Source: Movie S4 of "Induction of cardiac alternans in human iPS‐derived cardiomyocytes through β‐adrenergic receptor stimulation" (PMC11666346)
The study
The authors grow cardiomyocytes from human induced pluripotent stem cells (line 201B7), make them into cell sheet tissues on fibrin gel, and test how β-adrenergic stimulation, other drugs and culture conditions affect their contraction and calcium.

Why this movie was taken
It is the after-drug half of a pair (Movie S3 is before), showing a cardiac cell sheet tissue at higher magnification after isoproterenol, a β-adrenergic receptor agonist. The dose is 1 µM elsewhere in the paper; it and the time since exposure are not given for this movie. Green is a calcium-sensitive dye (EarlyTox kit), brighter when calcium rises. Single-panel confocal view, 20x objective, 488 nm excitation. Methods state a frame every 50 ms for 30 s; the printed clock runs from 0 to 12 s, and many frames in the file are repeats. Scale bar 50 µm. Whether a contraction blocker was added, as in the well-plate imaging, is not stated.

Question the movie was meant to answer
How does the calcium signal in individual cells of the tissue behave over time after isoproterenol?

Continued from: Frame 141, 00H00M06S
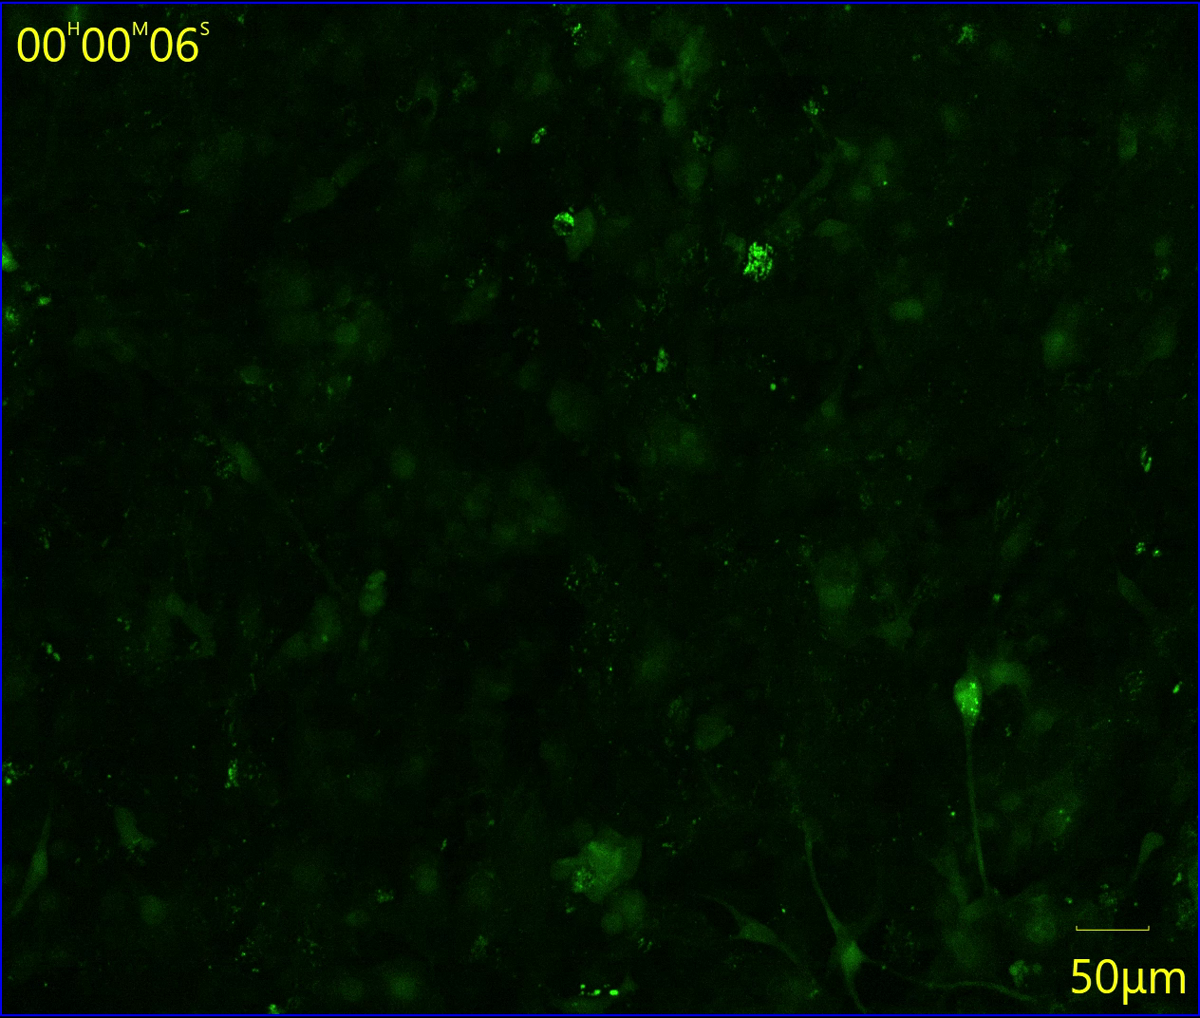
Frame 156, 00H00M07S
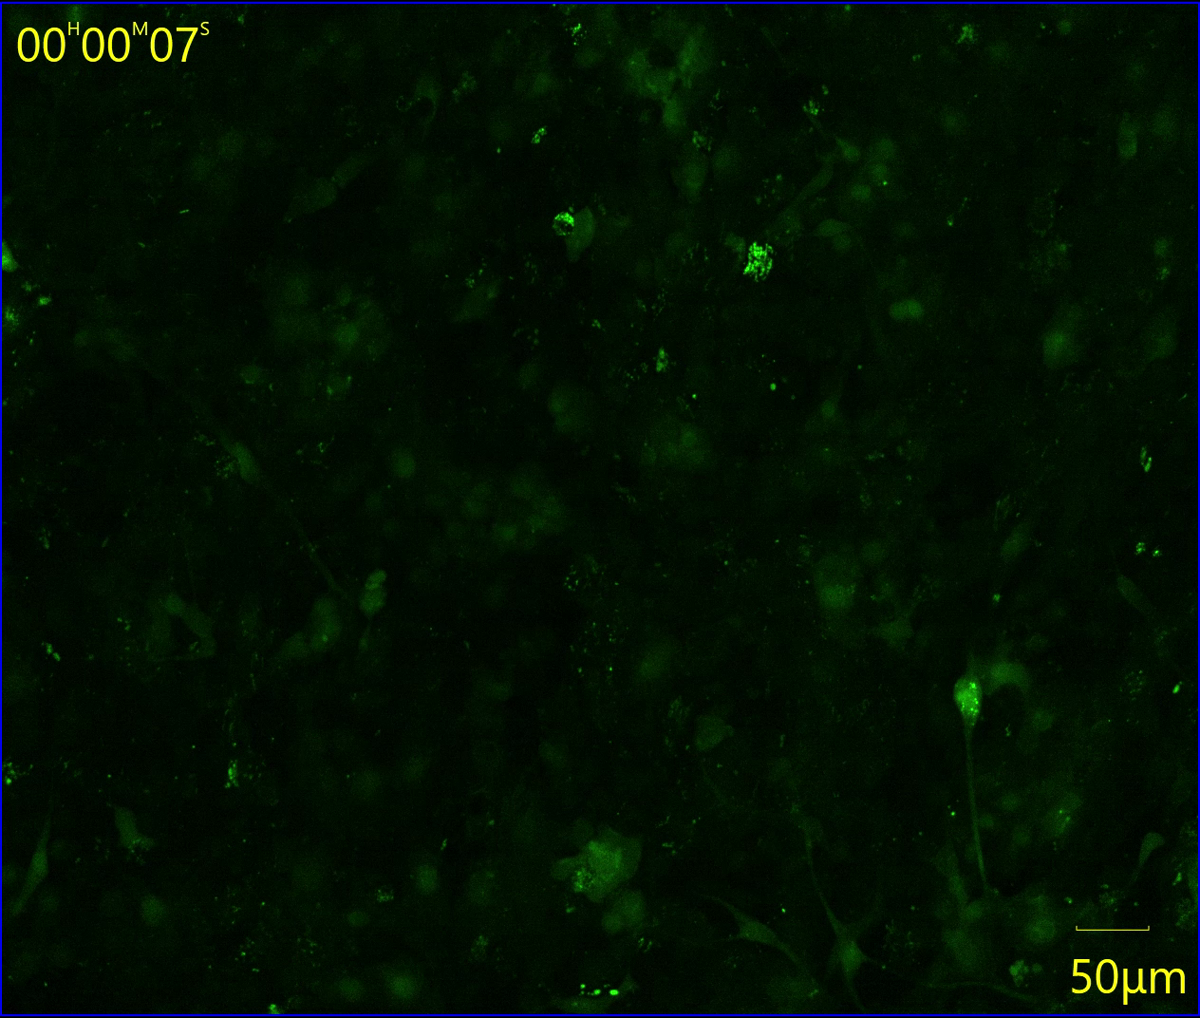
The cardiomyocytes fire an eighth beat and relax back to diastole while the clock reads seven seconds, 0.99 s after the seventh. It is another tall, brief beat, so alternans has now held through four pairs. The tall beats again follow the slightly longer intervals, and granules near the bottom of the tissue move more than a micrometre during this one, against a small fraction of that in the seventh. Contraction therefore seems to alternate in strength with the calcium peak.

The margins above and below are lit before the middle as the beat begins. This matches the camera's row order seen in every beat, including before the drug, and does not show uneven arrival of excitation.

Cytosolic calcium then falls steeply without a plateau, leaving many probable nuclei lit. The angular myocyte's pair fades slowly and is still just resolved as two. The central triangular cell and lower-left spindle cell again outlast the sheet.

The multipolar cell is visible after the fall but then dims, its branches fainter than after the seventh beat. This supports a slow calcium rise that follows long beats and decays across brief ones. The granular clusters stay constant.

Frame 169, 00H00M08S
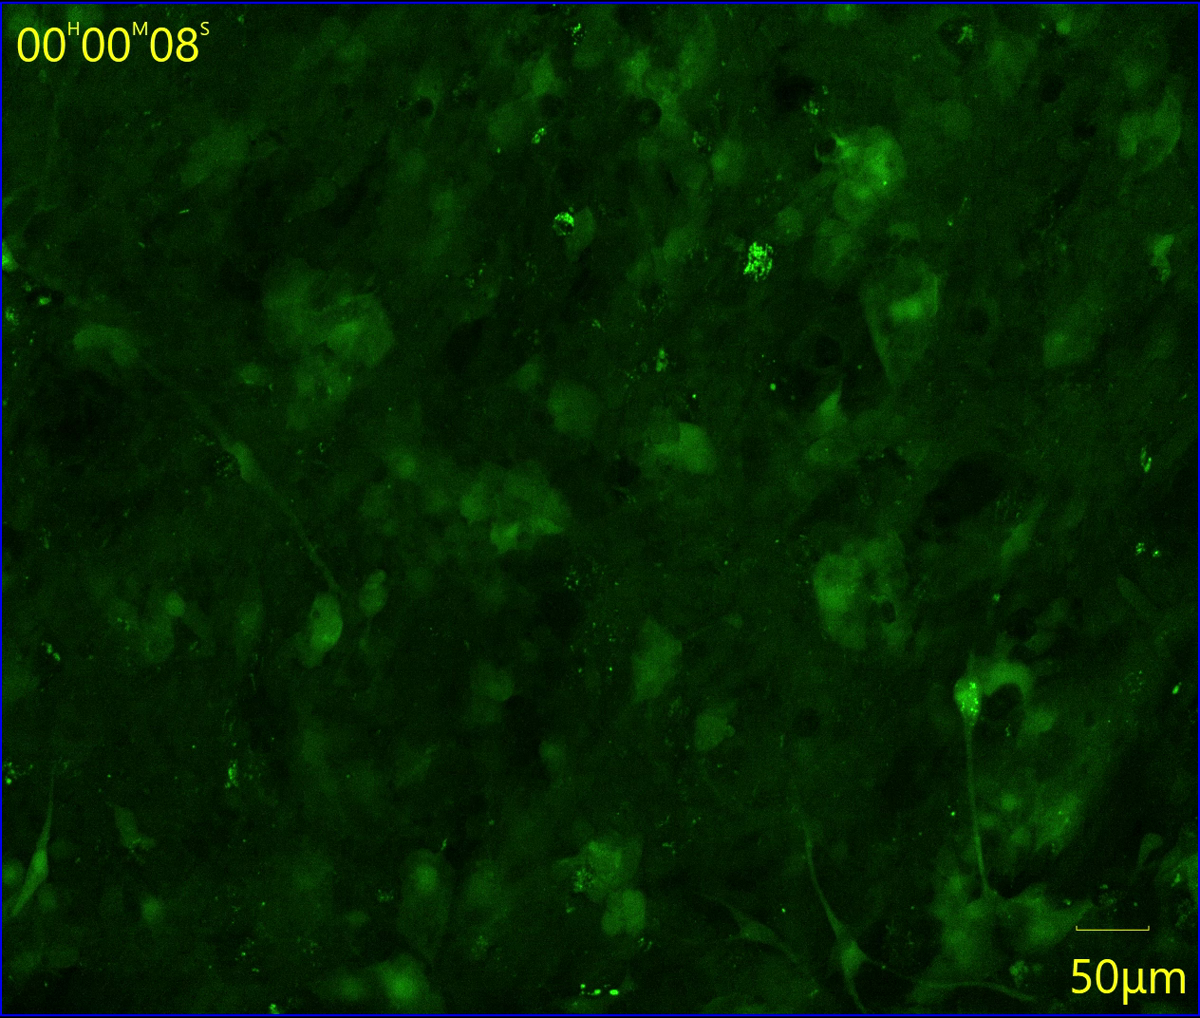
The cardiomyocytes fire a ninth beat and have begun clearing it. It starts 0.91 s after the eighth, while the clock still reads seven seconds, so the sheet no longer fires just once per clock second and beats slightly faster than 60 per minute. The ninth beat is low and long, as alternans predicts. Cytosolic calcium drops quickly to an intermediate level that lingers, probably as SERCA and the exchanger work against continued entry. In the angular myocyte, the probable nuclei already outshine the cytoplasm.

The steadily bright group near the bottom seems to shrink while its lobed neighbour brightens, and a slender cell beside the upper myocytes disappears. Their own signals do not fall; the surrounding myocytes rise more, so these non-cycling cells lose contrast and merge with the lit sheet. The granules embedded in the bottom group stay sharp and almost still, so contraction has not carried them out of focus in this weak beat.

The long spindle cell and the multipolar cell emerge during the plateau, now clearer than in the preceding diastole. Both rise relative to their surroundings while the myocytes are steady or falling, which supports a late, beat-linked calcium rise. The granular clusters remain constant.

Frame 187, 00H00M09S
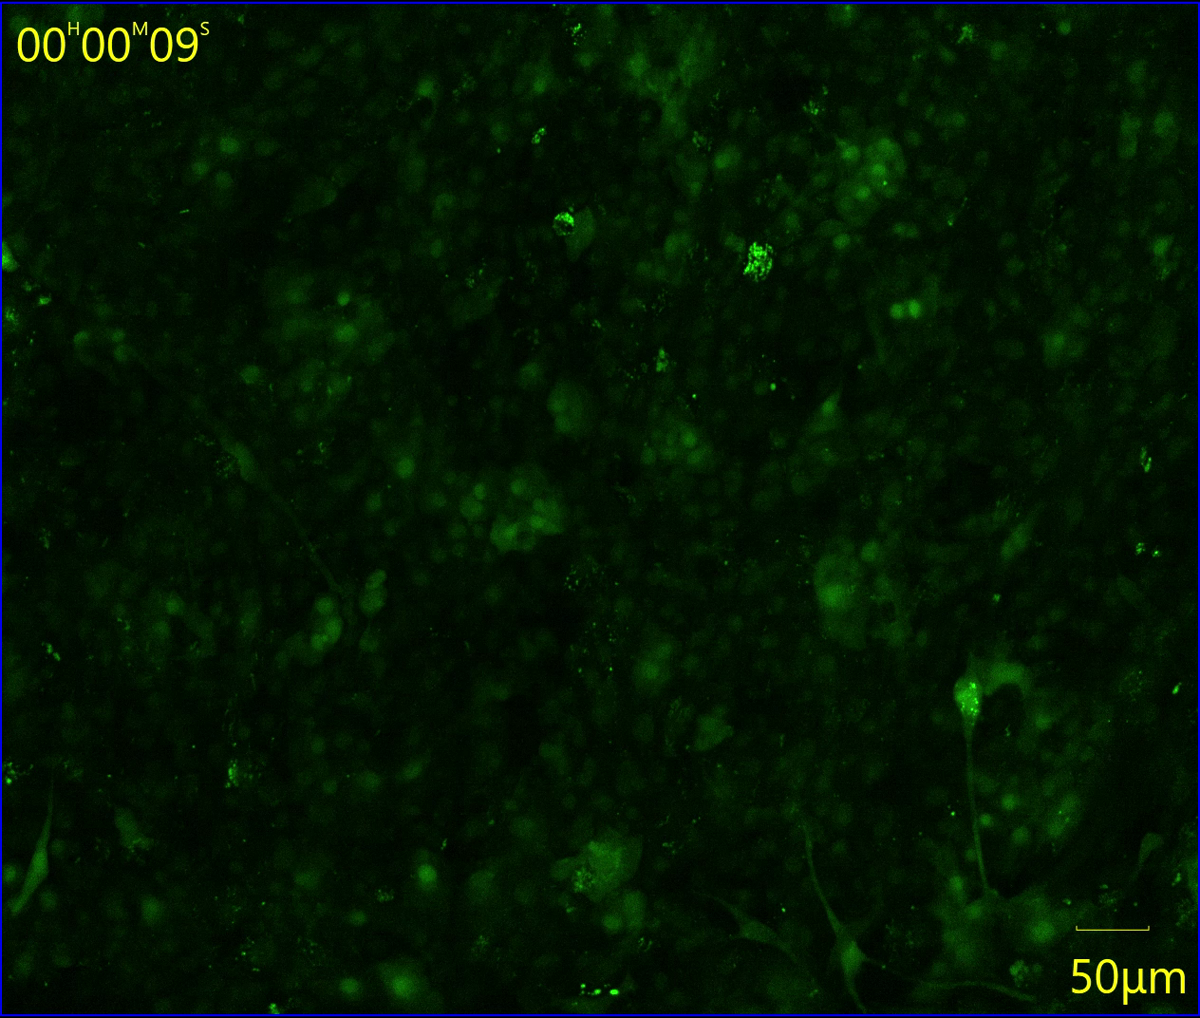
The cardiomyocytes finish clearing the ninth transient, rest in diastole, fire a tenth beat and clear most of its cytosolic calcium. The tenth is tall and brief, keeping the alternation through five pairs. Nine intervals take 8.6 s, about 63 beats per minute, roughly twice the rate in a separate field filmed before the drug, where beats did not alternate. Faster pacing under β-adrenergic drive probably leaves too little time for full recovery of release or repolarisation, although different fields make this a comparison rather than proof.

Before the full flash the upper and lower margins are slightly brighter than the middle. This is the camera's row order again, not a spread of excitation.

As the cytoplasm clears, probable nuclei stand out across the sheet, including the angular myocyte's pair. Granules near the bottom of the tissue shift by more than a micrometre around the peak and are almost back in place as the calcium falls. The slender cell beside the upper myocytes is still hard to see. Lit nuclei and residual glow around it probably mask it, since relaxation is nearly complete. The multipolar cell has not added to its late rise after the ninth beat. The granular clusters stay constant.

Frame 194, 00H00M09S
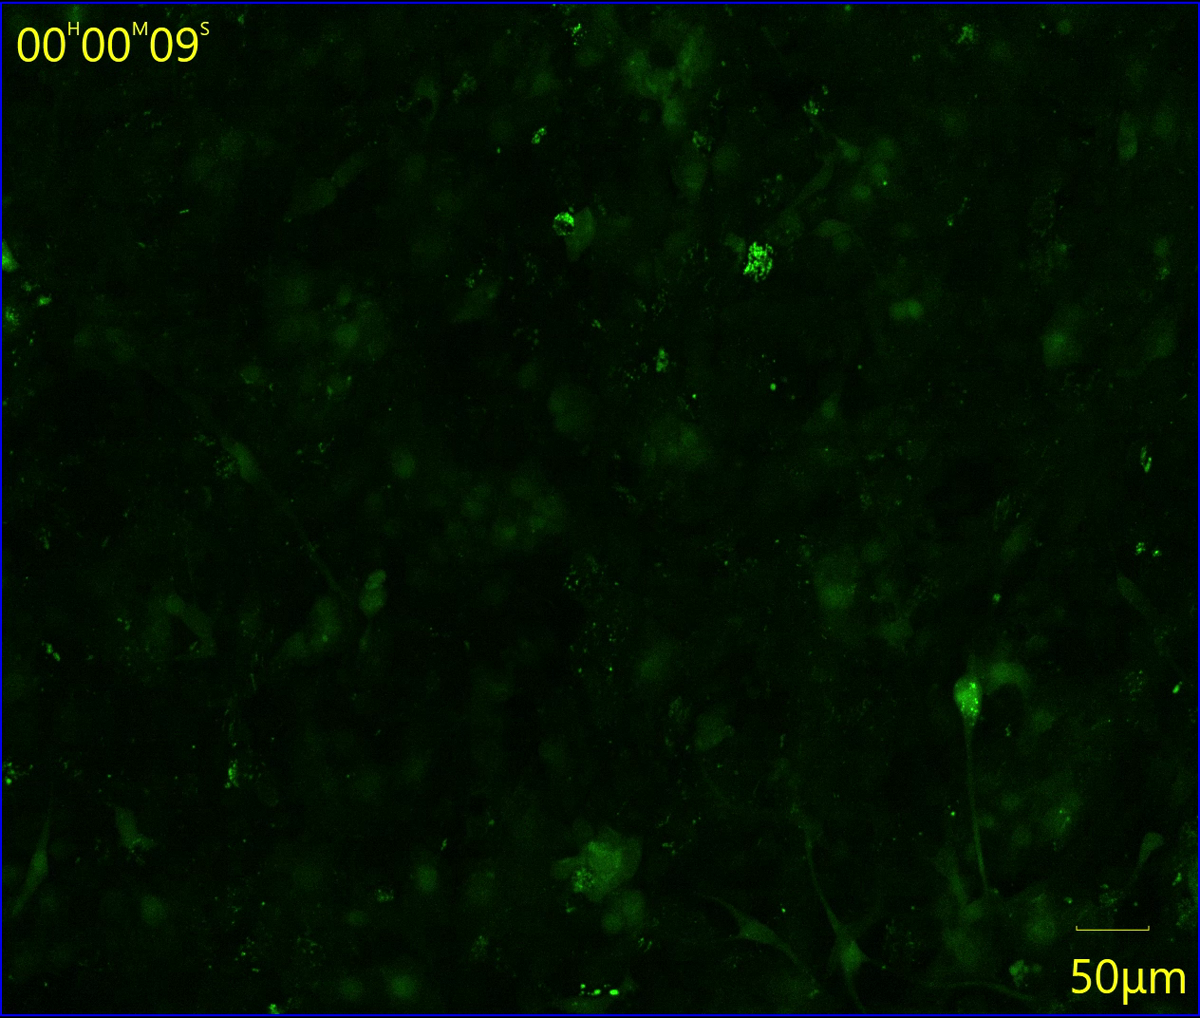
The cardiomyocytes finish the tenth beat and settle into diastole, with no eleventh rise yet. Most cytosolic calcium had already been cleared, so what remains is mainly the slow tail. Rounded probable nuclei fade over several frames across the sheet, and the angular myocyte's sharp pair sinks into one dim, blurred patch. The central triangular cell and lower-left spindle cell dim too.

The signal lost from the angular myocyte during such tails still has the shape of two sharp, separate nuclei, while a faint diffuse pool around them stays constant. The apparent blurring therefore comes from nuclear calcium draining away above that pool rather than from a change of focus. This strengthens slow nuclear clearance as the main cause. In other cardiomyocytes, nuclear calcium is thought to leave mainly by diffusion through nuclear pores, which slows its decline [PMC4405540].

The slender cell beside the upper myocytes reappears partway through this tail, as neighbouring nuclei and cytoplasm darken around it. It has no need to become active or move. The multipolar cell changes only slowly. The steadily bright bottom group and the granular clusters persist, as expected if their signal does not depend on the beat.

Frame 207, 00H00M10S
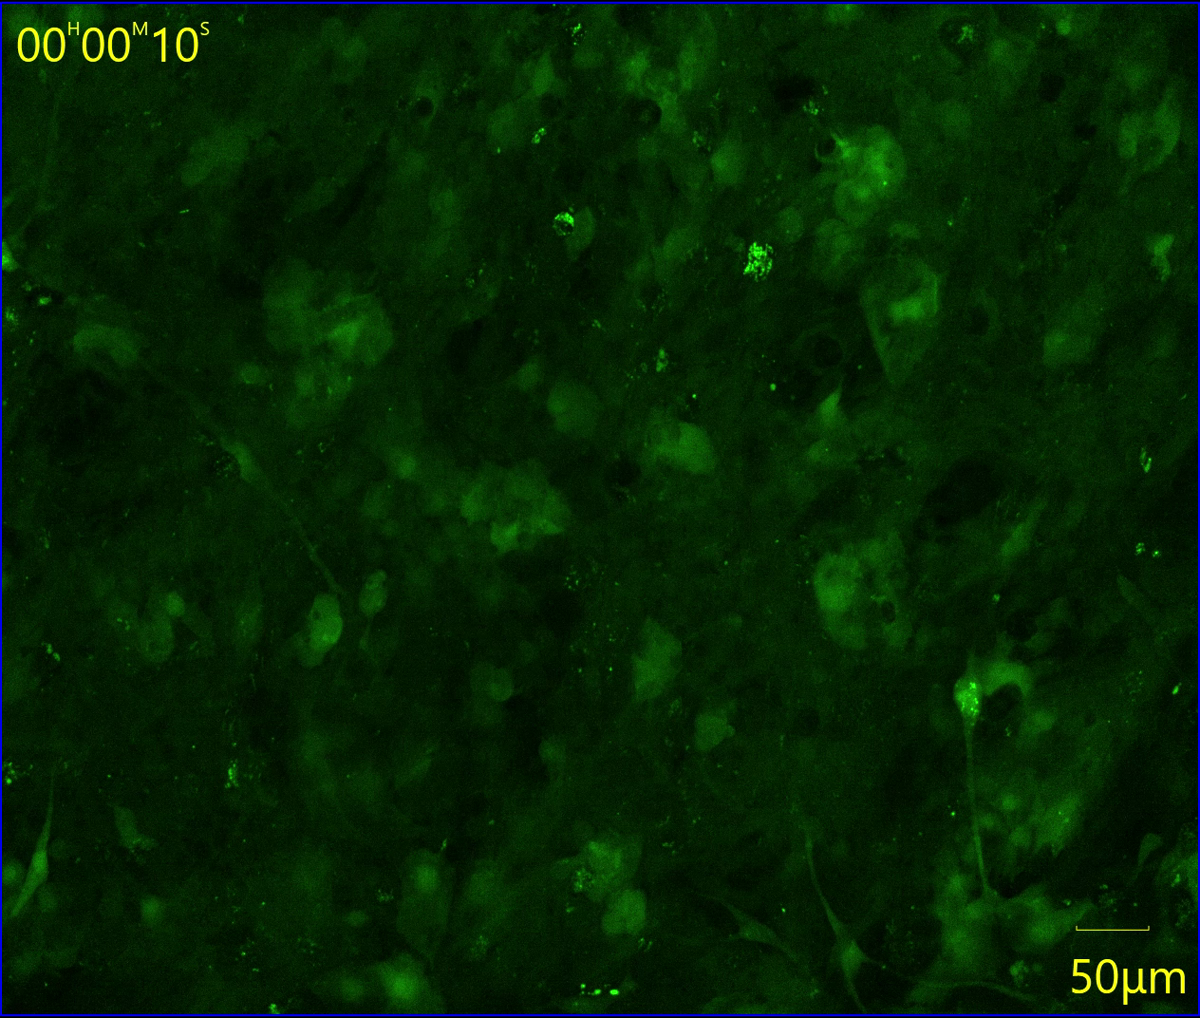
The cardiomyocytes fire an eleventh beat and are partway through clearing it. The sheet first spends several more frames in diastole, its probable nuclei fading slightly, then goes high across the tissue, with any early difference between middle and margins explained by camera row order. The onset follows the tenth by 0.92 s, and ten intervals take about 9.5 s, so the pacemaker runs slightly above 60 beats per minute. The beat is low and long, as alternans predicts after a tall one.

Cytosolic calcium drops sharply from the peak, then declines only slowly on a plateau. This probably reflects release ending while L-type entry during a long action potential offsets SERCA and the exchanger. The flat sheet dims more than the rounded myocytes, and the angular cell's nuclear region outshines its cytoplasm.

The slender cell beside the upper myocytes disappears again and the bottom group seems to shrink, because the lit sheet rises to their level; movement in this weak beat is slight. The long spindle cell's process, hidden at the peak, becomes clearer than it was in diastole, which favours a delayed calcium rise over simple unmasking. The multipolar cell is rising too. The granular clusters hold steady.

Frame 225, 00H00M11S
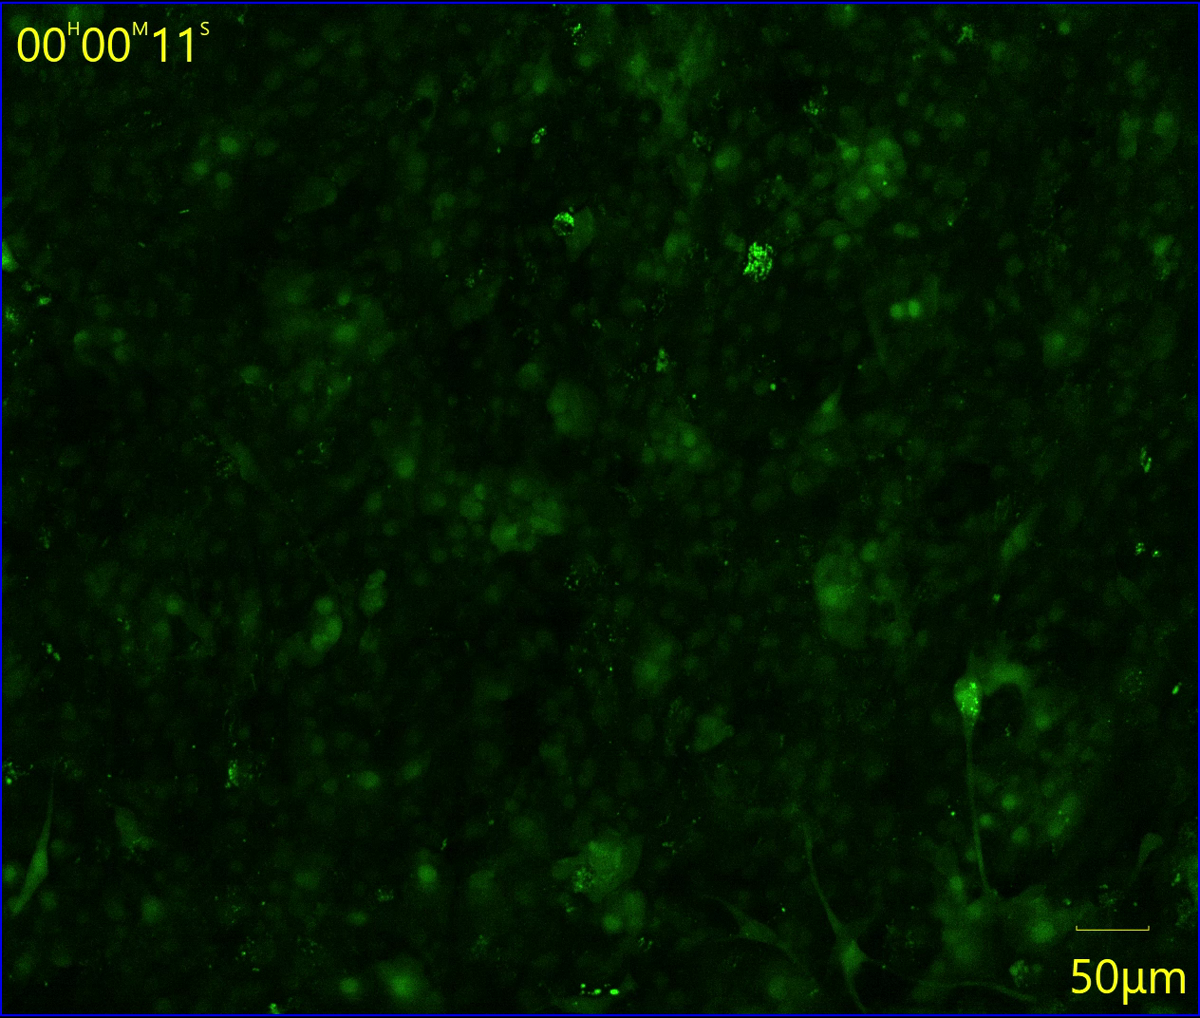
The cardiomyocytes finish the eleventh beat, rest in diastole, fire a twelfth and clear most of its cytosolic calcium. The twelfth is tall and brief, follows an interval of 0.99 s, and begins while the clock still reads ten seconds. Six pairs of beats now show the same alternation without drift between the two forms. Granules near the bottom of the tissue move by nearly two micrometres at its peak, against well under one in the eleventh, so strong and weak contractions accompany tall and low calcium peaks.

After the steep fall, small rounded probable nuclei dot the whole tissue, so slow nuclear clearance looks general. The angular myocyte's pair had sunk into a dim patch in diastole; now it is sharp again because fresh calcium fills the nuclei. The slender cell beside the upper myocytes is masked once more while the cells around it stay lit.

The long spindle cell's process was clear as the eleventh beat decayed but is faint at a similar stage of the twelfth. The multipolar cell likewise rose through the eleventh and gains nothing clear from the twelfth. Both fit a slow response that builds during long beats, although residual myocyte glow could hide part of it. The granular clusters remain constant.

